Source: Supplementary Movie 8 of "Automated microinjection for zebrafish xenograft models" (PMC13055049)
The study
The authors build a robot that injects dyes or cancer cells into anaesthetised zebrafish larvae, mainly 2 days post-fertilization, lying at random on an agarose plate, and test it at several sites in the body.

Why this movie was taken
It shows the fully automated mode aimed at the duct of Cuvier (DoC), a broad vein on the yolk sac that carries blood to the heart. The injected substance is phenol red, a coloured dye seen in transmitted light; no fluorescent marker is described. The fish line is not stated (wild-type ABTL and transparent Casper lines were used in the study). The movie is a recording of the touch screen: one camera image with control buttons around it and a "ZR" readout in mm, not explained. A bottom camera (0.5x) gives wide views for finding larvae; a top camera (10x) gives close views with the needle. The software can overlay detected blood flow in red, so red is not necessarily dye. No clock or scale bar is given.

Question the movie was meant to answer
Can the robot place the needle and inject without manual control, and where does the dye go?

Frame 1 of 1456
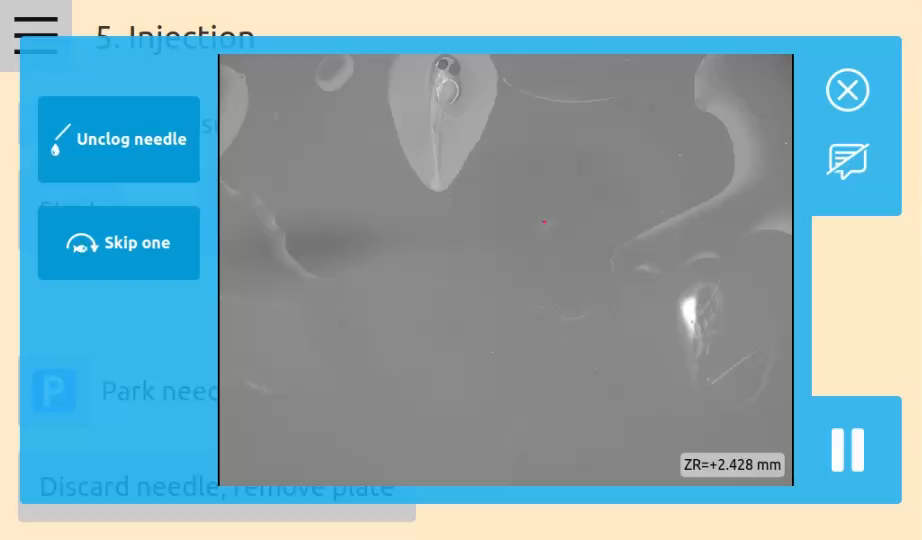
The system is an anaesthetised zebrafish larva, probably about 2 days old, whose own circulation should decide where an injected dye goes. At this age, the heart already drives a closed loop: blood leaves through the arteries to the head and trunk, returns through the cardinal veins, and drains through the paired ducts of Cuvier, broad thin-walled veins crossing the yolk to the heart's inflow end. Anaesthetics such as tricaine block the sodium channels behind nerve and muscle firing, so larvae stop swimming while the heart usually keeps beating. Phenol red placed inside the duct should therefore be swept into the heart and then diluted through the body; dye that misses should stay as a local pool in the yolk or the space around the heart.

For now, the larva appears intact, but a small amount of dye could not be seen at this magnification, so whether it has already been injected is unknown. It lies in a thin film of liquid, with two dark pigmented eyes, a rounded yolk bulging to one side and a straight tail, a posture that fits anaesthesia. Heartbeat and blood flow cannot be resolved either. The small red spot lies on bare agarose away from the larva, so it is neither dye in tissue nor detected blood flow; it may be a positioning mark.

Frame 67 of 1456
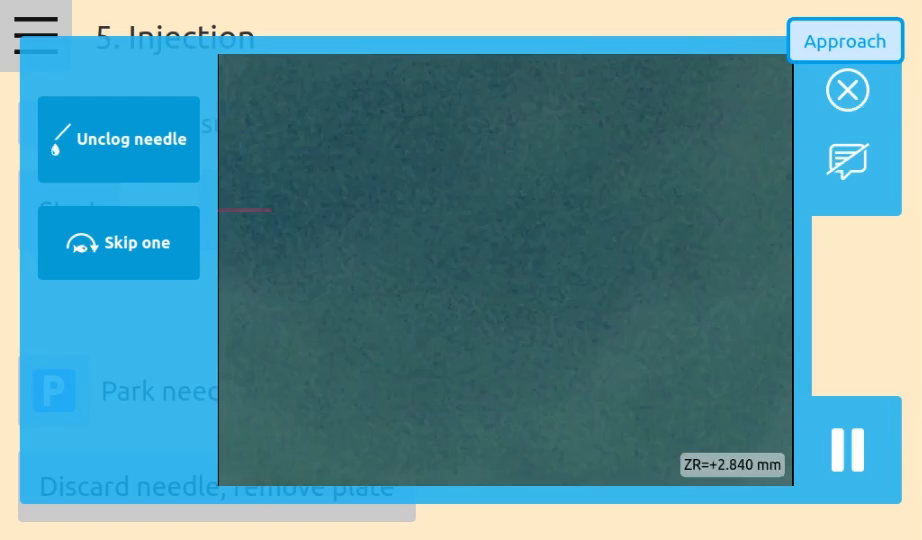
The larva now being targeted has not yet been pierced or injected, so its circulation is still untested. The plate has moved to a stretch of agarose with different scratches and a differently shaped liquid film, so this is probably a second larva rather than the first. It too lies still and straight-tailed with its yolk to one side, and shows no escape response in the wide views, as expected under anaesthesia.

The close view then shows the needle tip and, during the approach, a broad blurred ring beneath it, probably the edge of the larva or its liquid film far out of focus. By the end no tissue is recognisable, so heartbeat, blood flow and the duct of Cuvier cannot be judged. No phenol red is seen leaving the needle: the red lines are targeting marks, and the earlier red spot kept its place in the view while the plate moved, supporting the idea that it is a positioning mark.

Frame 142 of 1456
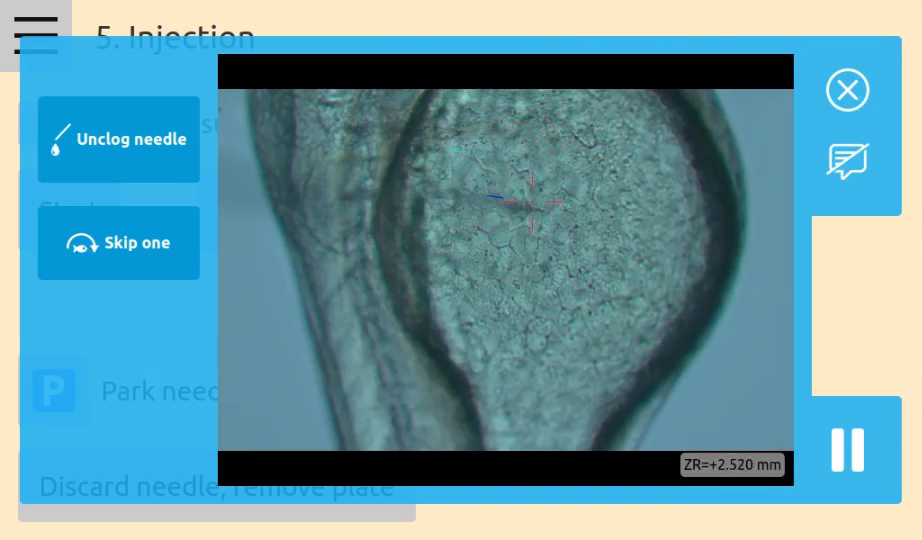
The larva now presents its yolk, the surface that carries the duct of Cuvier, and it still looks intact and uninjected. As focus comes down onto the tissue, blur resolves into polygonal outlines. These are probably tightly packed yolk globules, perhaps with outlines of the thin covering skin superimposed. At this age the yolk is a lipid- and protein-rich food store, wrapped in a living syncytial layer that processes its nutrients for export. The trunk runs alongside, and the yolk narrows toward its tailward extension, so the head lies beyond the opposite edge.

The targeting cross lies over the broad part of the yolk, a plausible place for the duct, but the thin, nearly transparent vein shows no distinct walls here, and flowing blood cells cannot be identified. The small dark smudge at the cross may be the needle tip or its shadow. With no dye pool or leaking yolk visible, there is no evidence of piercing yet.

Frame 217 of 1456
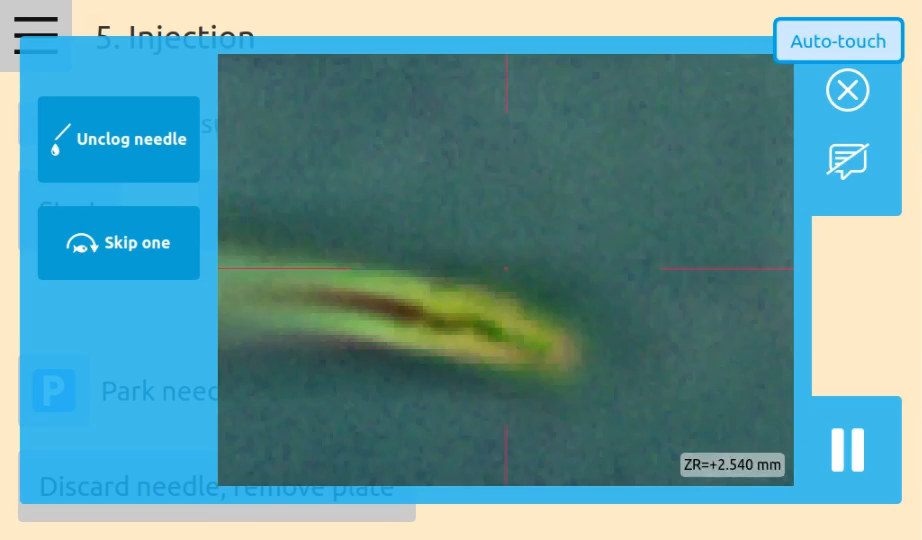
The larva's blood is flowing through the duct of Cuvier, in front of the needle's target, while the yolk itself stays still. Between successive views the yolk's outline and polygonal pattern keep their positions, but fine granules change within one band that enters from the trunk, crosses the yolk on its head side and widens like a trumpet toward the far margin. These granules are blood cells: individual ones move away from the trunk, toward the heart's inflow. A strip beneath the trunk also flickers, probably one of the main trunk vessels. The far, heart-side margin rocks in and out about every 18 frames, so the heart is probably beating under anaesthesia, although sparse sampling could hide the true rate.

The targeting cross lies just tailward of the visible band, near the vein's lower edge. Skin and yolk show no twitch, dent or leak, so the larva still appears uninjected.

Contrast then rises abruptly with the landmarks in place, and the flow and pulsing stop everywhere at once. That fits a processed, held picture rather than a sudden arrest of the circulation. The view then leaves the yolk for a blurred, tapering object with a dark core, probably the needle, its lumen possibly holding phenol red.

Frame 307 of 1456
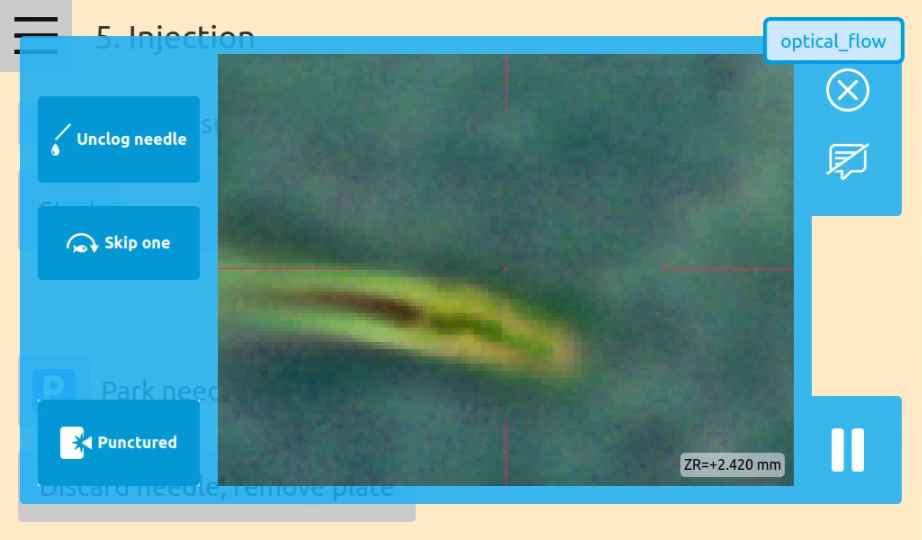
The larva still shows no response to the needle, probably because the tip is only now approaching its surface. Broad, soft light and dark patches gradually emerge beyond the tip and gain contrast while the ZR readout falls from 2.540 to 2.420 mm. Tissue, probably yolk or neighbouring trunk, is likely coming closer to focus as needle and larva are brought together; the needle itself keeps its sharpness and place in the view.

Contact should first dent the elastic skin, which stretches before it gives way, and the duct wall beneath it. No dent, drag or sudden shift of tissue can be seen, so contact is unproven. The software's new "optical_flow" label probably means it is looking for such movement, or for moving blood; the "Punctured" button is an option offered, not evidence of piercing. The needle's dark core stays inside and no plume leaves the tip, so phenol red has not visibly entered the larva.

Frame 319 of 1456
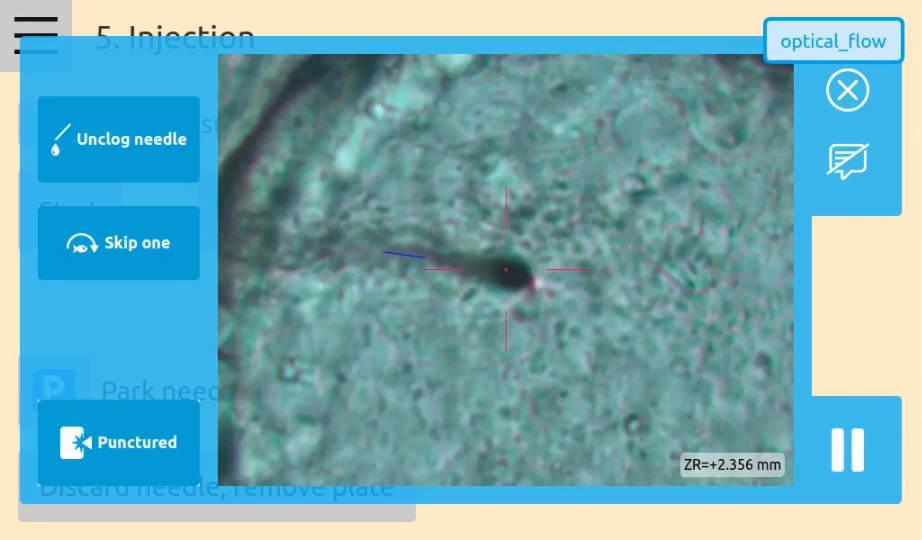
The larva's yolk now lies under the needle, and its surface may be starting to bear the tip's load, although the skin and duct wall cannot be shown to have given way. The view switches abruptly from the needle close-up to a wider field of granular yolk, supporting the earlier reading that the soft patches were out-of-focus yolk. ZR has fallen further, to 2.356 mm.

The needle's shaft ends in a dark, blunt patch with a bright point at the target. This could be the out-of-focus tip and its shadow, or skin pushed into a dent whose steep sides deflect light. The surrounding granules show no obvious large-scale puckering, and no yolk is leaking.

Small dark bodies lie ahead of the tip and on its head side, roughly where cells were streaming through the duct earlier, so they are probably blood cells, with the tip near the vein's lower edge. One view cannot show them moving. The reddish tinge at the tip resembles faint fringes elsewhere, so it may be optical or a flow overlay. No spreading plume shows that phenol red has entered the circulation.

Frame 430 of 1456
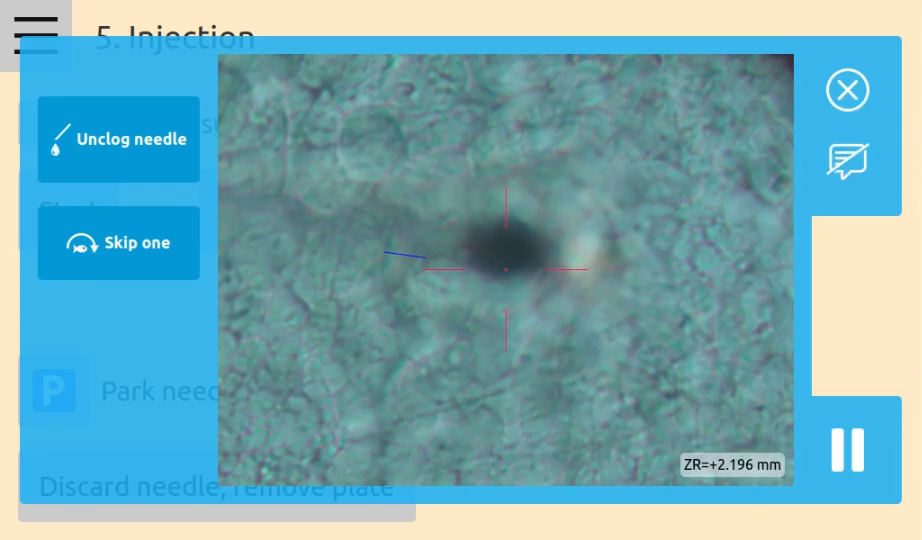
The larva's surface tissue first yields under the needle, then probably gives way. As ZR falls from 2.356 to 2.214 mm, the dark patch at the tip slides forward past the target and broadens into a skewed shadow. This fits elastic skin, perhaps with the duct wall, stretching into a steep-sided dent. At ZR 2.209 mm the patch abruptly returns to the target as a smooth, blurred oval, and the "optical_flow" label and "Punctured" button disappear. Such a recoil is expected when stretched tissue ruptures and releases its load, and the software apparently stopped looking for puncture then. A robotic adjustment or refocus could contribute, since the needle is now blurred while the yolk globules and cell outlines later sharpen.

The larva shows no struggle or visible yolk leak. The pale glow accompanies the tip and follows an earlier bright spot there, so it is probably refracted light, not phenol red. After the recoil the picture changes little apart from one refocus, to ZR 2.196 mm, so the stillness of the blood-cell region says nothing about flow. Puncture is likely but entry into the duct remains unproven.

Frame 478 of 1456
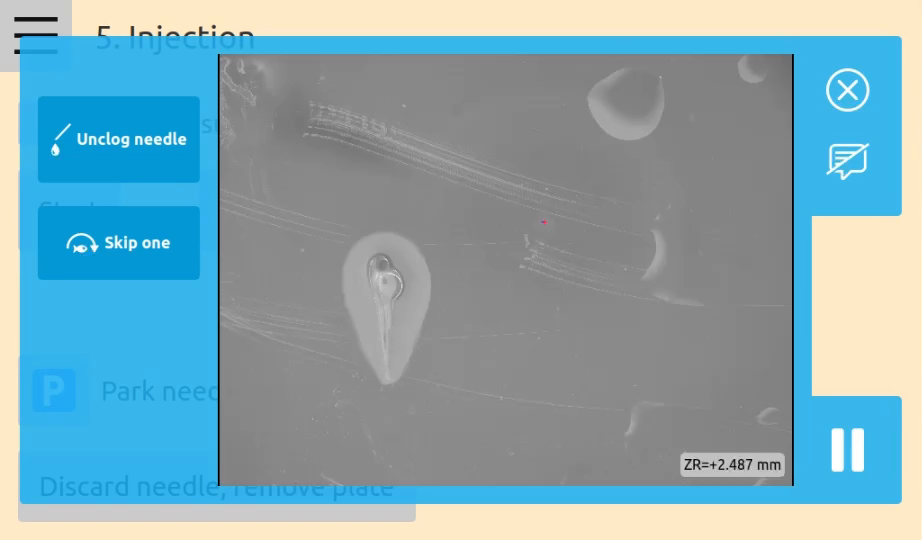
The larva has now been injected, and phenol red has probably entered the duct of Cuvier and is moving toward the heart. Dye is nearly absent at first, then appears as two patches, one at the tip and one farther from the trunk, and covers a growing area. The outer patch pales slightly while it sends a streak obliquely headward, which reaches the heart-side margin as the needle lifts. This repeats the trumpet shape of the blood stream seen here before injection, so transport inside the vein is more likely than a pocket beneath the skin. The patch at the tip stays put and may be a local deposit.

Beyond that margin lies a blood-tinted area, probably the heart or its inflow. It is there before dye comes near and darkens once, so its tint is blood, perhaps filling during a beat. Dye is not seen to fill a chamber or reach the trunk, so wider circulation remains unproven. The yolk stays round, without visible rupture. The pale glow noted earlier may partly have been dye in the needle.

The wide view then returns to this same larva, lying among the same scratches in the same film; its dye is too fine to see there.

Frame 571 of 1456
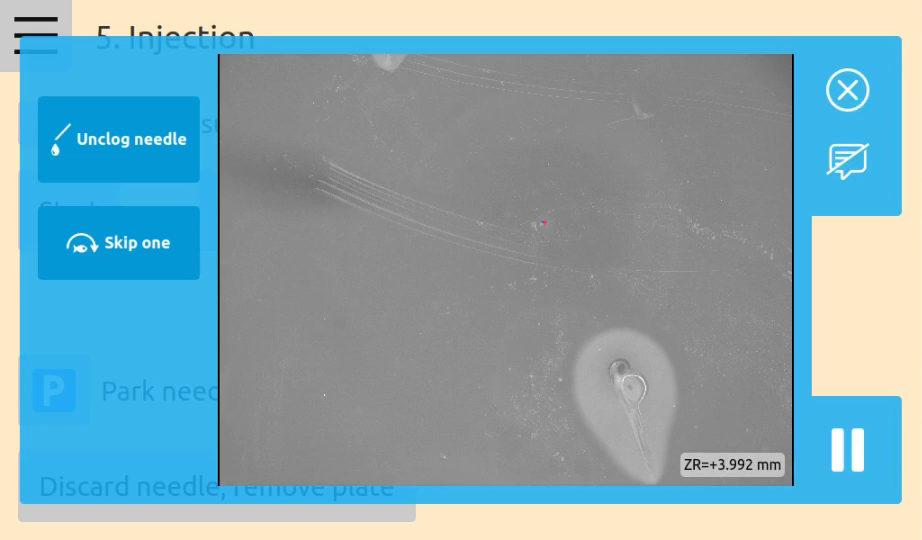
The injected larva still lies quietly in its film, then passes out of view, so where its circulation carries the phenol red cannot be followed further. The plate crosses mostly bare agarose, with only the edge of one liquid film passing, before a whole larva comes into view. Its film is tilted differently and the scratches around it are new, so this is probably another animal. ZR near 4.0 mm suggests the needle is well clear, and no injection occurs.

This larva lies still with its tail straight and its yolk rounded, again fitting anaesthesia. The thin film around it matters physiologically: at about 2 days, zebrafish take up oxygen mainly by diffusion through the skin, before the gills take over, so a moist surface helps sustain them on the plate.

A small dark spot marks its yolk. The first targeted larva carried a similar spot before its needle arrived and looks no different after injection, so the spot is probably optical or anatomical and does not mean this larva has received dye.

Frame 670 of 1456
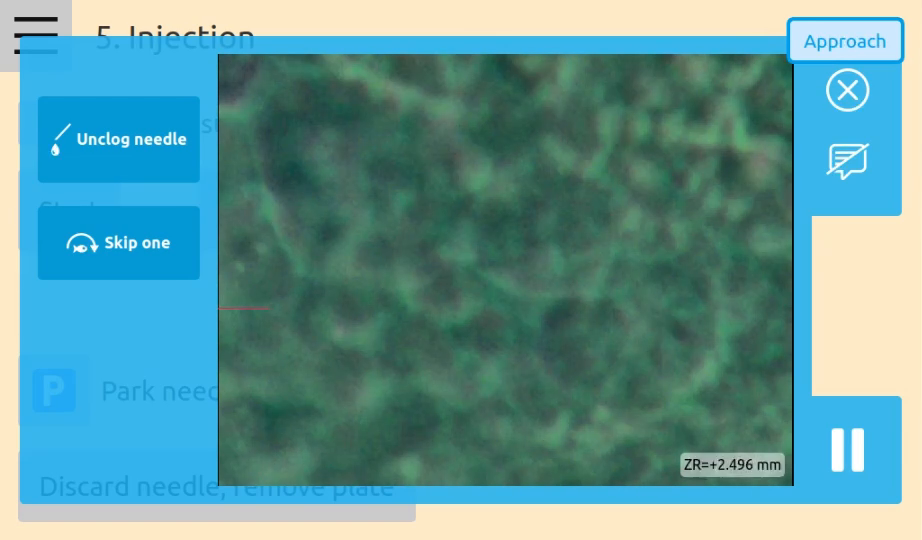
This next larva's yolk is probably intact and uninjected, and it stays still as it comes into focus. While ZR falls from 2.920 to 2.496 mm, a broad blurred ring gives way to featureless blur. That then resolves into closely packed, rounded dark compartments with pale borders, which fit yolk globules as in the earlier animal.

Between the last two views the compartments soften and longer, thin curved lines emerge, yet a broad arc near one edge keeps its place. The focus has therefore probably moved between layers of a stationary larva, rather than the yolk deforming. The lines may be outlines of flat covering skin cells or the yolk's own boundaries. A wall of the duct of Cuvier is also possible, but no stream of blood cells supports that.

No needle, dent or leak is seen. No distinct dye pool lies in this field either, which slightly weakens the idea that the yolk's dark spot was a deposit, though only part of the yolk may be visible.

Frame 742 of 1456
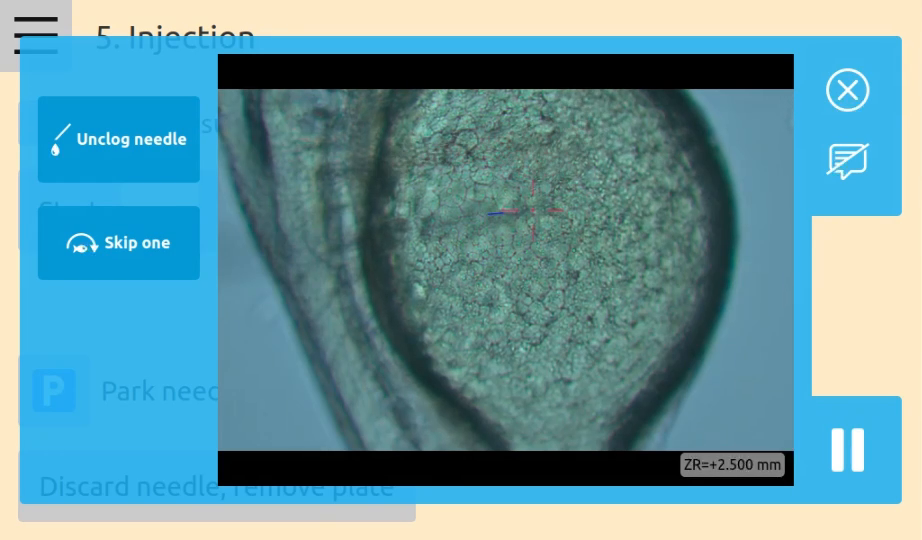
This larva's blood is moving through the duct of Cuvier, but slowly, across a yolk that looks round, intact and probably uninjected. Once the wider view is sharp, the large polygons stay put while fine granules change inside a single trumpet-shaped band. The band leaves the trunk as a narrow channel on the head side of the target and spreads over the middle of the yolk. The granules are blood cells drifting away from the trunk. Near the trunk they change quickly; where the band widens they creep by about 1% of the yolk's width or less every three frames, more slowly than in the first animal. Blood is expected to slow where a channel widens, and the cells look crowded. No heartbeat-like rocking of the far margin is seen here; the heart is probably beyond the view.

The wider view first shows the yolk with a pale rim, which turns dark as focus changes while the outline stays put; dense yolk lipid and protein bend light strongly. The polygons are probably yolk globules, so the curved lines in the close view were more likely their borders than a duct wall. No dye pool, dent or leak is seen, and the earlier dark spot was probably optical. A faint dark streak toward the target may be the out-of-focus needle.

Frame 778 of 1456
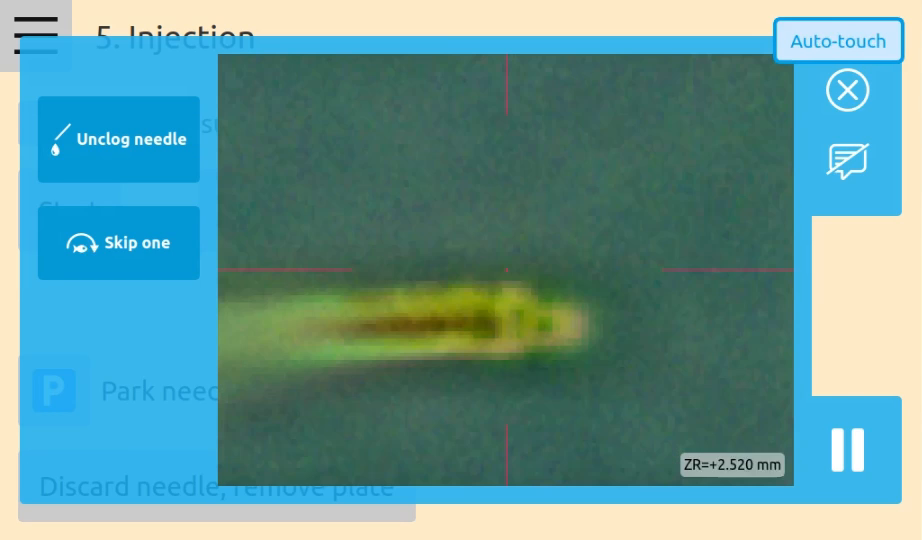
The larva's yolk and trunk hold their form while the robot prepares to touch it, and it probably remains uninjected. Contrast rises abruptly across yolk, trunk and background, but the yolk outline, globule borders and trunk bands stay in register. As in the earlier animal, this fits an imaging change rather than a tissue response.

The blood cells that were drifting through the duct also stop, just before the contrast change, together with every other small change in the picture. The software is therefore probably showing a held image, and this stillness is not evidence that flow has stopped or that the trunk cannot twitch. The trunk's long parallel bands are probably notochord and flanking muscle. The dark loops near the trunk could be borders of large globules or pigment cells.

"Auto-touch" then appears, presumably announcing the search for contact. The needle comes into view against featureless blur at ZR 2.520 mm, with a dark core that may be phenol red; no plume or tissue dent shows that it has reached the skin.

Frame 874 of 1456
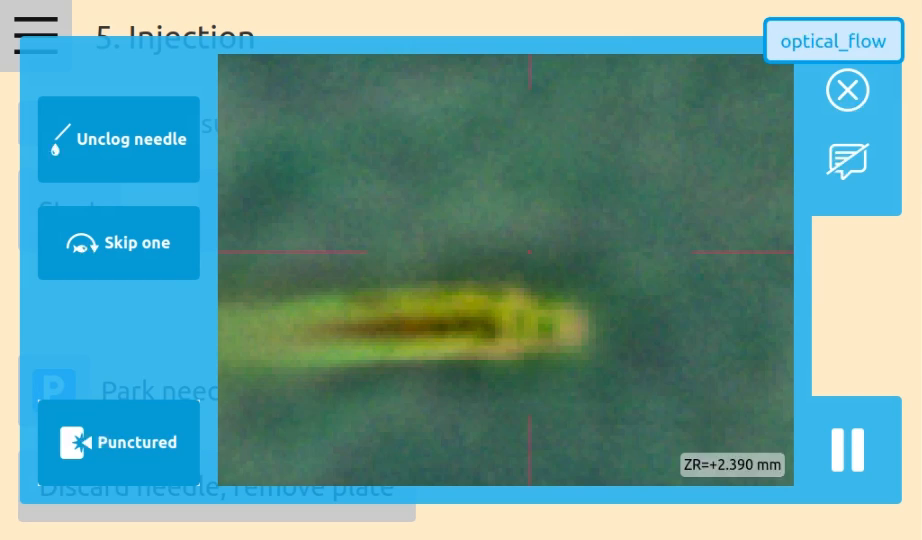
This larva probably still has intact skin, and no response to the needle is visible. As ZR falls from 2.520 to 2.390 mm, featureless blur gains soft light and dark patches, most likely out-of-focus yolk or trunk approaching the focal plane, as in the earlier animal. The patches strengthen gradually, without a sudden shift or drag spreading from the tip, so contact is not shown. The descent slows near the end, and "optical_flow" replaces "Auto-touch". The same label at a similar stage in both animals supports a search for tissue or blood movement.

At 2 days, zebrafish skin is known to be only about two cells thick, and the duct lies shallowly between it and the yolk. Little tissue therefore resists the needle, but a small overshoot could carry it through the vein into yolk. The needle's dark core is unchanged and no plume appears, so phenol red has not visibly entered the larva.

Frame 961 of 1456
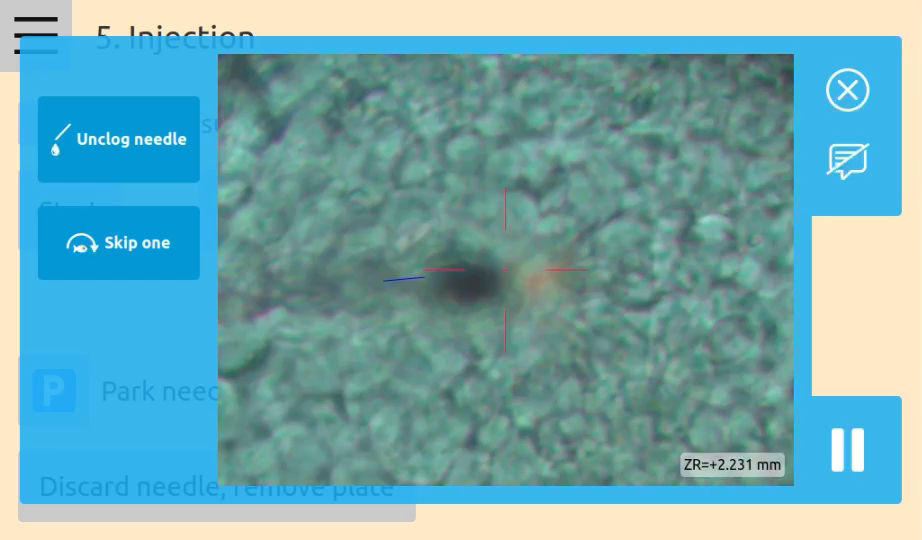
This larva's surface most likely stretches under the needle and then gives way, repeating the sequence seen in the first animal. Small rounded bodies, probably crowded blood cells of the duct, lie ahead of the tip when it first comes into view. As ZR falls from 2.324 to 2.236 mm, the compact dark patch at the tip slides forward and broadens into a skewed shadow around a bright point, as expected if elastic skin, perhaps with the duct wall, is pushed into a dent. At 2.231 mm the patch lies back behind the target as a soft oval and "optical_flow" and "Punctured" have vanished, consistent with recoil after rupture. Focus also shifts through the yolk, so part of this change may be optical or a needle adjustment.

Afterward the oval and the warm glow ahead of it hold steady, but so does everything else, including the region of blood cells. The picture is probably held, so its steadiness cannot show whether released dye is being carried away. The glow may be refracted light or dye at the tip. The yolk globules remain tightly packed, without visible leakage. Puncture is likely, but tip depth is unknown: it could lie in the duct or just beyond it in yolk.

